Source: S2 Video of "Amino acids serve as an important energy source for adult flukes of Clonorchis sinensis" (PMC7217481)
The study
The authors keep adult liver flukes, collected from the bile ducts of experimentally infected rats, in culture solutions with or without glucose and other nutrients. They test what gluconeogenesis (making glucose from non-carbohydrate sources) contributes, using MB05032, an inhibitor of the gluconeogenic enzyme fructose-1,6-bisphosphatase.

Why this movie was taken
It is one of eight videos comparing flukes with and without MB05032 in four culture solutions. Here, whole adult flukes are in high glucose DMEM (25 mM glucose) with 20 µM MB05032, filmed at day 5 of culture through a stereoscopic dissecting microscope. The matching untreated group is in a separate video. Single panel, three flukes in view. No fluorescent marker or stain is described, so colours should not be read as reporters. The related still images are given as ×32; there is no scale bar or printed clock, and the frame interval is not stated.

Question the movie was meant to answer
What are the body shape and movement of flukes kept in high glucose medium with MB05032?

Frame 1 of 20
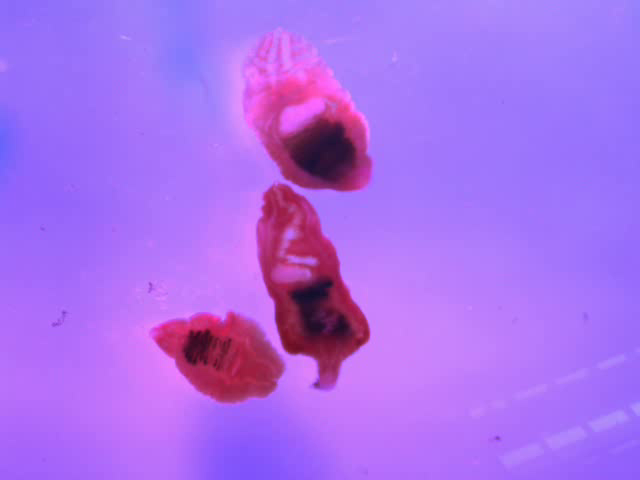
These are three adult *Clonorchis sinensis*, flat hermaphroditic flukes that normally crawl and anchor in bile ducts using an oral and a ventral sucker. Longitudinal, circular and diagonal muscles under a syncytial tegument lengthen and shorten the soft body. Adults import large amounts of glucose, partly through a sodium-glucose co-transporter in the tegument, and generate energy by glycolysis [PMC11253919]. MB05032 blocks fructose-1,6-bisphosphatase, which turns fructose-1,6-bisphosphate into fructose-6-phosphate on the route back to glucose. With 25 mM glucose outside, the experiment asks whether flukes can keep their shape and movement without that route.

At day 5 the uppermost and smallest flukes are short and broad, less than twice as long as wide, while the middle one is still about 2.4 times as long as wide. Puckered margins suggest shortened longitudinal muscle. The dark mass in each is probably the egg-packed uterus, its folds showing as transverse bars in the smallest fluke. The pale sac beside it in the other two is probably the seminal receptacle, and the pale tracts beyond it testes or excretory bladder. That arrangement would make the narrow stalk on the middle fluke its head end, stretched out while the trunk stays shorter. The internal organs remain distinct, with no obvious disintegration. One frame cannot distinguish active contraction from a fixed contracture, so motility is still open.

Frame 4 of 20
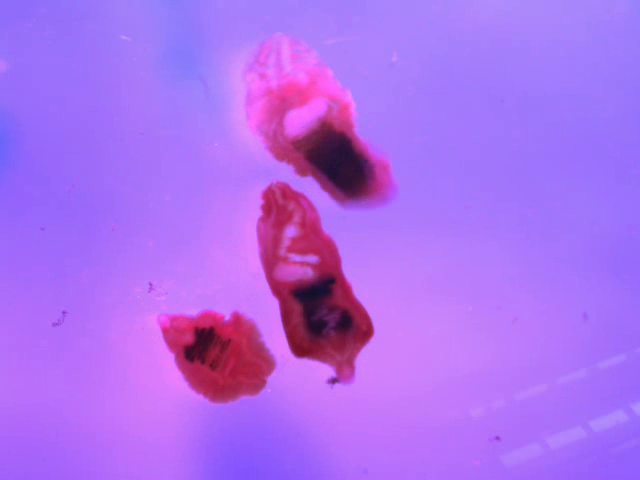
All three flukes are moving actively, so their compact shape is not a fixed contracture. Most movement is in the front part of the body. The uppermost fluke lengthens and narrows its uterine region, pulls it back into a blunt, rounded end, then extends it further, and the egg-filled uterus deforms with the body wall. Circular muscle probably squeezes the fluid-filled parenchyma to lengthen the body, and longitudinal muscle shortens it again. The blurred tip may be lifting toward the lens or moving fast.

The middle fluke swings and shortens its narrow stalk, supporting its identity as the head end, while its hind trunk hardly changes. The smallest fluke draws in both ends slightly and becomes more compact. None travels far, so this looks like probing without effective crawling.

Muscle and nerve therefore still have usable ATP at day 5 with MB05032, probably from glycolysis of absorbed glucose or stored glycogen. Whether vigour is reduced needs the untreated group.

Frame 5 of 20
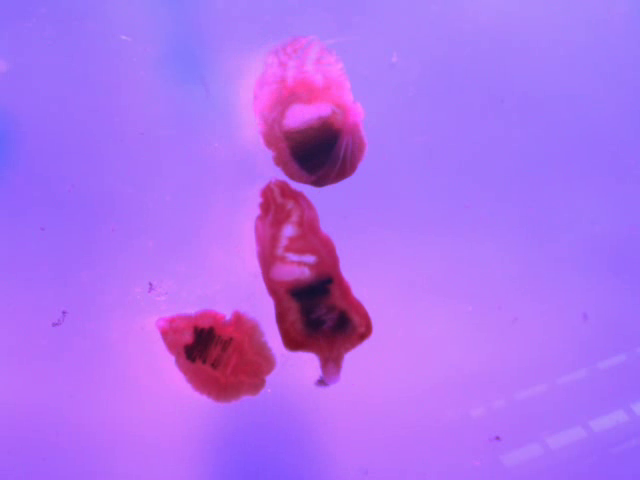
The uppermost fluke has reversed its extension and folded its front over or under itself, leaving a short, broad, rounded end. The visible dark uterus loses about a quarter of its area and becomes a wedge with a straight edge, while fine pale lines run through a veil of tissue beside it; eggs are not easily compressed that much in one step, so a flap of body wall probably covers part of it. Longitudinal muscle on one face probably curls and shortens the front together. The trunk also turns about 19°, the pale sac and the uterus behind the fold swinging with it, so the movement is not confined to the head.

The middle fluke does the opposite: its head stalk lengthens, narrows and swings toward the smallest fluke, while the trunk and uterus stay nearly the same. A dark particle moves with the tip, perhaps stuck to it or held by the oral sucker. The smallest fluke is essentially still.

The flukes therefore move independently, and the uppermost can extend, fold and turn, which argues for retained neuromuscular control under MB05032 despite the compact posture.

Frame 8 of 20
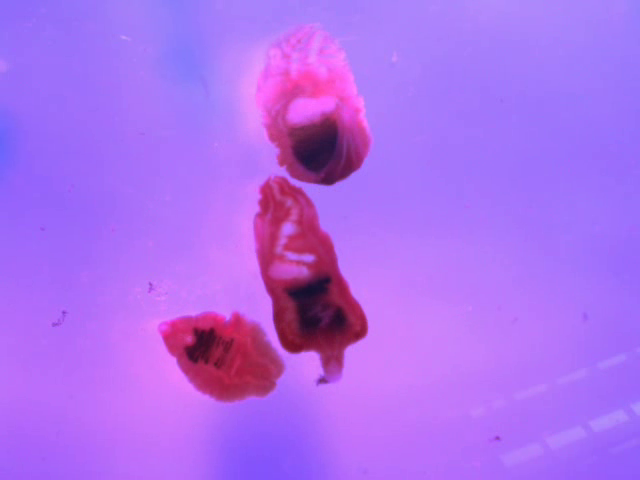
The uppermost and middle flukes each run through a cycle of movement and return almost to their starting posture, so this is repeated probing in place rather than crawling. The middle fluke loses its distinct head stalk as the whole front tapers and the uterus narrows with it, then redraws the stalk to one side and swings it back between broad shoulders. The stalk is therefore a transient posture, probably made by circular muscle squeezing the front while longitudinal muscle keeps the region behind it short. The testis-bearing hind part stays nearly still.

The uppermost fluke unfolds, pushes out a pointed front, then rounds it off again. The pale lines beside its uterus vanish and return with this cycle, supporting folding of the body wall rather than a fixed structure. The smallest fluke does the reverse of its neighbours: its head end holds while its hind margin pushes out, lengthening it by about 7%.

Repeated, reversible contraction thus persists at day 5 with MB05032, without travel.

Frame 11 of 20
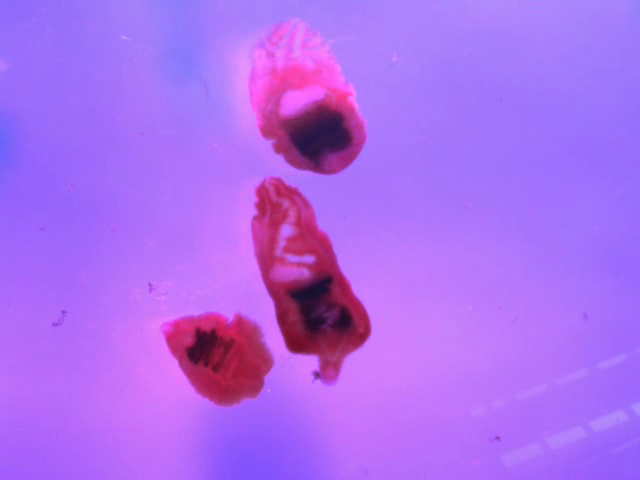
The uppermost fluke unfolds its front end, then draws it back into a rounded shape, and the middle fluke repeats its probing stroke. In the uppermost fluke the pale lines disappear as the uterus opens into a broad block, as expected if a fold of body wall had covered it. A pale patch then appears at one side of the front and, after the front squares off, at its leading edge, where it indents the uterus's outline. This could be the head tucked against the body, or a sucker; the view cannot separate them. In the last step the whole fluke shifts tailward, away from its neighbour, by roughly 7% of its length, while debris stays put.

The middle fluke's shoulders taper into the head, then re-form around a short stalk, while the hind trunk stays nearly still. The smallest fluke makes its strongest contraction so far, drawing its hind margin in, out slightly and in again until it is about 12% shorter, while its head end barely moves.

Muscle can still repeat contraction and relaxation with MB05032 present, which fits continued ATP supply, but the movement remains local, without sustained elongation or clear crawling.

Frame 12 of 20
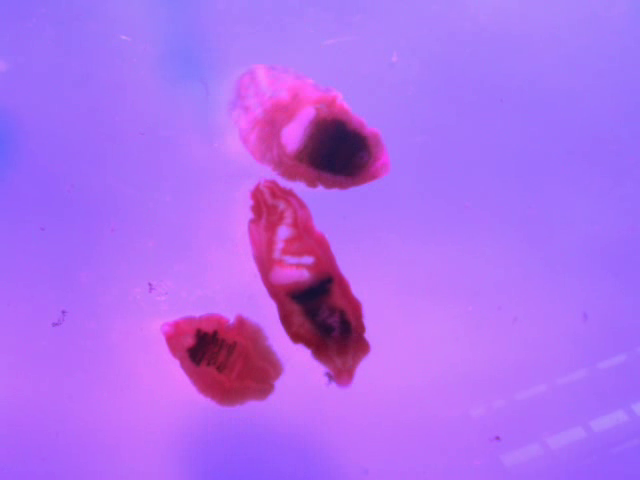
The uppermost fluke turns its whole body by about 35°, front and hind ends moving in opposite directions, and shifts its trunk up to the hind end of the middle fluke until the two almost touch. The pale sac, probably the seminal receptacle, and the uterus turn together, so this is a turn of the trunk rather than only a bend of the head. Debris stays in place, which argues against medium flow. Muscle contracting more on one side probably drives it, though a turn is still not sustained crawling. The hind end loses its crisp folds, perhaps because it lifts out of focus.

Its rounded front also becomes pointed, and the pale indentation disappears, favouring a transient fold or tucked head. A small round spot at the uterus's front edge may be the ventral sucker.

The middle fluke again absorbs its stalk into a tapered front, narrowing the uterus with it, and its hind trunk turns about 5° the same way, perhaps nudged by its neighbour. The smallest re-extends its hind margin, lengthening by about 9%, and its uterine folds spread, so it is cycling between shortening and lengthening at the hind end.

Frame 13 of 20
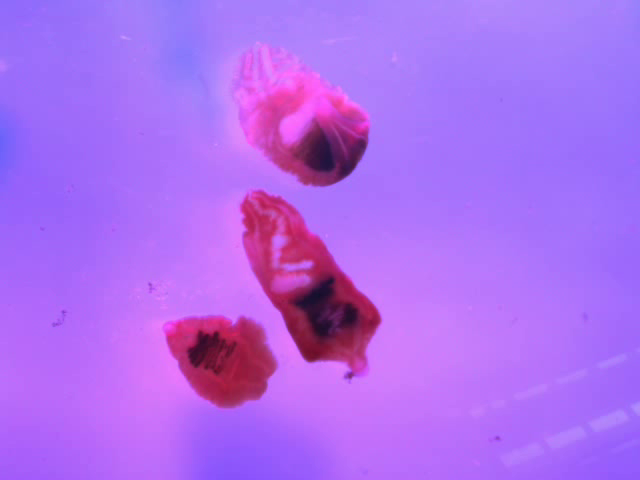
The uppermost fluke folds its front end back over or under the body and swings its trunk about 11° back. The pointed front becomes a blunt curve, pale creases fan across the egg-filled uterus, and only a wedge of uterus, about 60% of its former visible area, stays fully dark. The darkness showing faintly through the creased veil suggests a flap of body wall lying across it, probably curled by longitudinal muscle. The puckers at the hind end sharpen again, consistent with it having lifted out of focus earlier.

The middle fluke converts its tapered front into broad, square shoulders with a tiny pale-tipped head stalk, and its whole trunk pivots by about 8°, the hind tip swinging away from the uppermost fluke. The gap between them opens, so contact or displaced medium may have pushed it, although its own one-sided contraction could do the same. The trunk also moves slightly headward, by about 3% of its length. The uterus widens with the shoulders, so shortening displaces soft tissue sideways. The dark particle again follows the head tip, favouring attachment.

The smallest fluke draws its hind margin in, deepening the notch. Coordinated contraction thus continues under MB05032, still without sustained elongation.

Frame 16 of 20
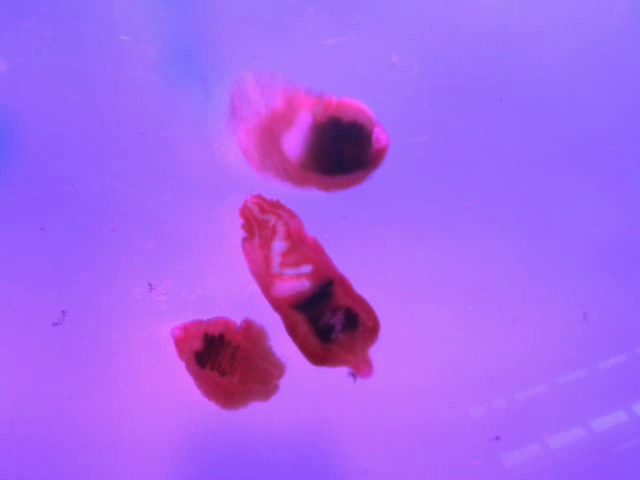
The uppermost fluke completes another stroke and turns its trunk again. It unfolds its front end and squeezes it into a narrow, pale-tipped neck, then draws this back to a cone as the trunk swings about 29° in one step, and finally to a blunt front as the trunk eases back about 8°. The creases vanish as the front unfolds, and the uterus broadens again on shortening. Because the pale tip stays traceable until it indents the uterus's outline, the earlier patch there was probably the withdrawn head tip, perhaps including the oral sucker. The pale sac and uterus rotate together, and the hind end blurs again, probably lifting from the dish.

The middle fluke extends its head stalk, shortens it into a tapered front, then re-forms rounded shoulders, with the hind trunk nearly still in its new orientation.

The smallest fluke first extends its hind margin by about a tenth of its length, then its pale-tipped front and uterus follow, shifting it backward by about 7% of its length while nearby debris stays put. This sequence, hind end out and front end in, is a single backward step, probably by a travelling contraction, rather than sustained crawling. All three retain contractility under MB05032.

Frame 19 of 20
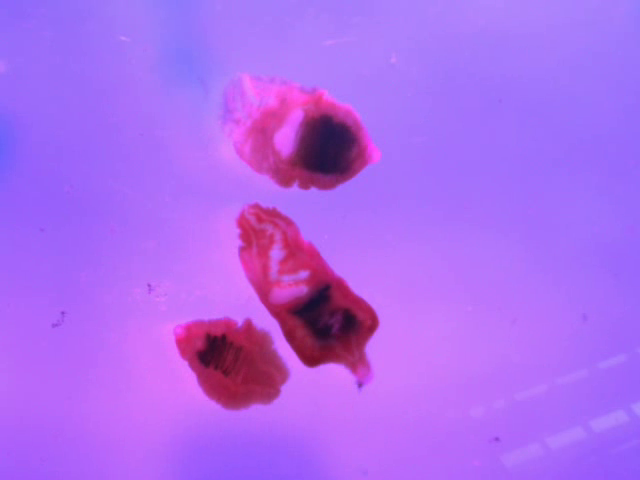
The middle fluke pushes its head forward and then draws its hind trunk toward it. Its stubby head stalk lengthens within a tapered front, shortens again between rounded shoulders, then re-forms as a longer, narrower stalk tipped by the dark particle. In the last step the testis-bearing trunk and pale sac shift headward as a unit by about 2–3% of body length, the uterus follows less, and the shoulders hold position while debris stays put. Longitudinal muscle in the mid-body has probably shortened, pulling the hind end up; whether a sucker grips is not visible.

The uppermost fluke re-extends its withdrawn head tip to one side, broadens it into a cone and partly retracts it to a nub. Its trunk swings about 14° back with the first extension and about 15° forward again with the second, so head and trunk move together. This supports reading the indenting patch as the head. Its marginal notches smooth during the fullest extension and return on shortening, though tilt could also flatten them.

The smallest fluke pushes its hind margin out, in and out again while its head end nearly holds, so it pulses without a second clear backward step. Movement persists under MB05032, and the uppermost and smallest flukes stay short and broad.

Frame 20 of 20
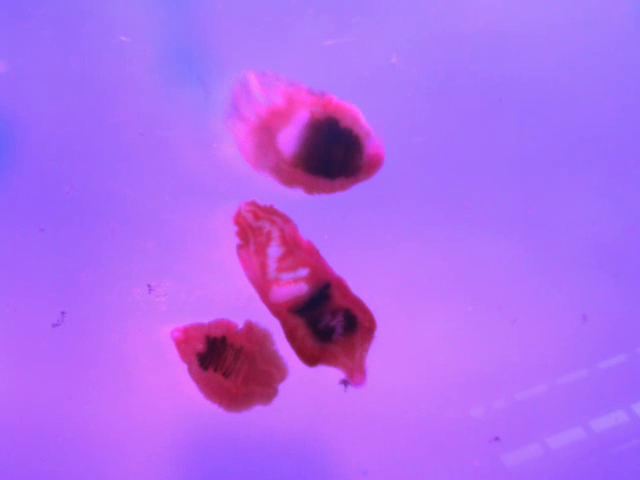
The uppermost fluke withdraws its head nub into a rounded front, while the middle fluke shortens its narrow stalk into a broader cone, so both are still probing in the last frame. In the uppermost, the uterus stays broad and a pale patch beside the front margin may be the tucked head. Its side notches smooth even as the head retracts, so tilt or local stretching probably flattens them as well as extension, and the hind end blurs as if lifting.

The middle fluke's dark particle now lies beside the head rather than at its tip, as it has in most frames. It is probably loosely stuck debris rather than something gripped by the oral sucker. Its hind trunk eases back only slightly, and the smallest fluke barely changes.

At day 5 with MB05032 in high glucose, these flukes remain contractile, the uppermost and smallest short and broad and the middle one longer. Two work mainly the front end and the smallest mainly its hind margin. The trunks turn and make small steps, but none crawls in a sustained way. Glycolysis of absorbed glucose probably supports this, but the movie does not measure it, and any inhibitor effect needs the untreated group.

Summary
Adult *Clonorchis sinensis* move by muscles working against a soft, fluid-filled body: circular muscle probably narrows and extends it, and longitudinal muscle shortens and widens it. The frame interval is unknown, so times are frame numbers. In frame 1 the uppermost and smallest flukes are short and broad and the middle one is about 2.4 times as long as wide, all with puckered margins. By frames 4–5 the uppermost extends its front, then folds it over the egg-filled uterus while turning its trunk about 19°, and the middle fluke swings its head stalk. Both repeat such strokes through frame 20. The uppermost turns about 35° the other way by frame 12, folds its front again in frame 13, turns about 29° more in frame 15 and withdraws its head tip in frame 16. The middle fluke's trunk pivots about 12° over frames 12–13, as the uppermost comes close and moves off, and its hind trunk shifts headward in frame 19. The smallest repeatedly pulses its hind margin, changing length by about 7–12%, and steps backward by about 7% of its length over frames 14–16. Sustained contraction requires ATP; adults are known to import glucose and make energy by glycolysis [PMC11253919], but this movie does not measure it.

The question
At day 5 with MB05032 in high glucose, the flukes are often notched at the margin, two of them short and broad, but all intact and motile. Two repeatedly stretch, fold, retract and swing the front end; the smallest pulses its hind end. None shows sustained crawling, although trunk turns and small steps occur. The movie answers the descriptive question clearly: frames 1 and 20 show the posture, 4, 5, 13 and 14 show reversible shape change, and 12 and 15 show turns. In the matching untreated movie (S1) both flukes also have notched margins and shorten at times to under twice as long as wide, so these features alone do not mark the inhibitor. Those two flukes also stretch to over three times as long as wide, with a waist, and each travels about three quarters of its length over its 20 frames, whereas none of the three here relocates that far. This fits reduced travel with MB05032, but two or three flukes and unstated frame intervals cannot establish it. Nor can the movie show that gluconeogenesis is dispensable; that needs more flukes, timed recordings and proof of enzyme inhibition.

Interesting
1. The uppermost and middle flukes work mainly the front, the smallest mainly its hind margin. In trematodes generally, the region ahead of the ventral sucker is thought to serve locomotion and the region behind it to be only faintly contractile [PMC4571110], so a mobile front may be normal. I am confident of the difference but not its cause. Track front and hind lengths in treated and untreated flukes, and stimulate the hind end.

2. The uppermost and smallest trunks stay short while parts of the body contract and relax. Longitudinal muscle may hold lasting tone, or culture itself may shorten the flukes, since untreated flukes also shorten for a time. Folding exaggerates the shortness in some frames. The mechanism is a guess. Measure length from day 0, wash out MB05032, and apply a muscle relaxant.

3. The middle fluke turns just as its neighbour swings close and away, so it may have been pushed, by touch or by moved medium, or may have responded to contact. Debris stays put, which argues against bulk flow. Confidence is low with one event. Film single flukes in separate wells, and compare turns with and without a neighbour.

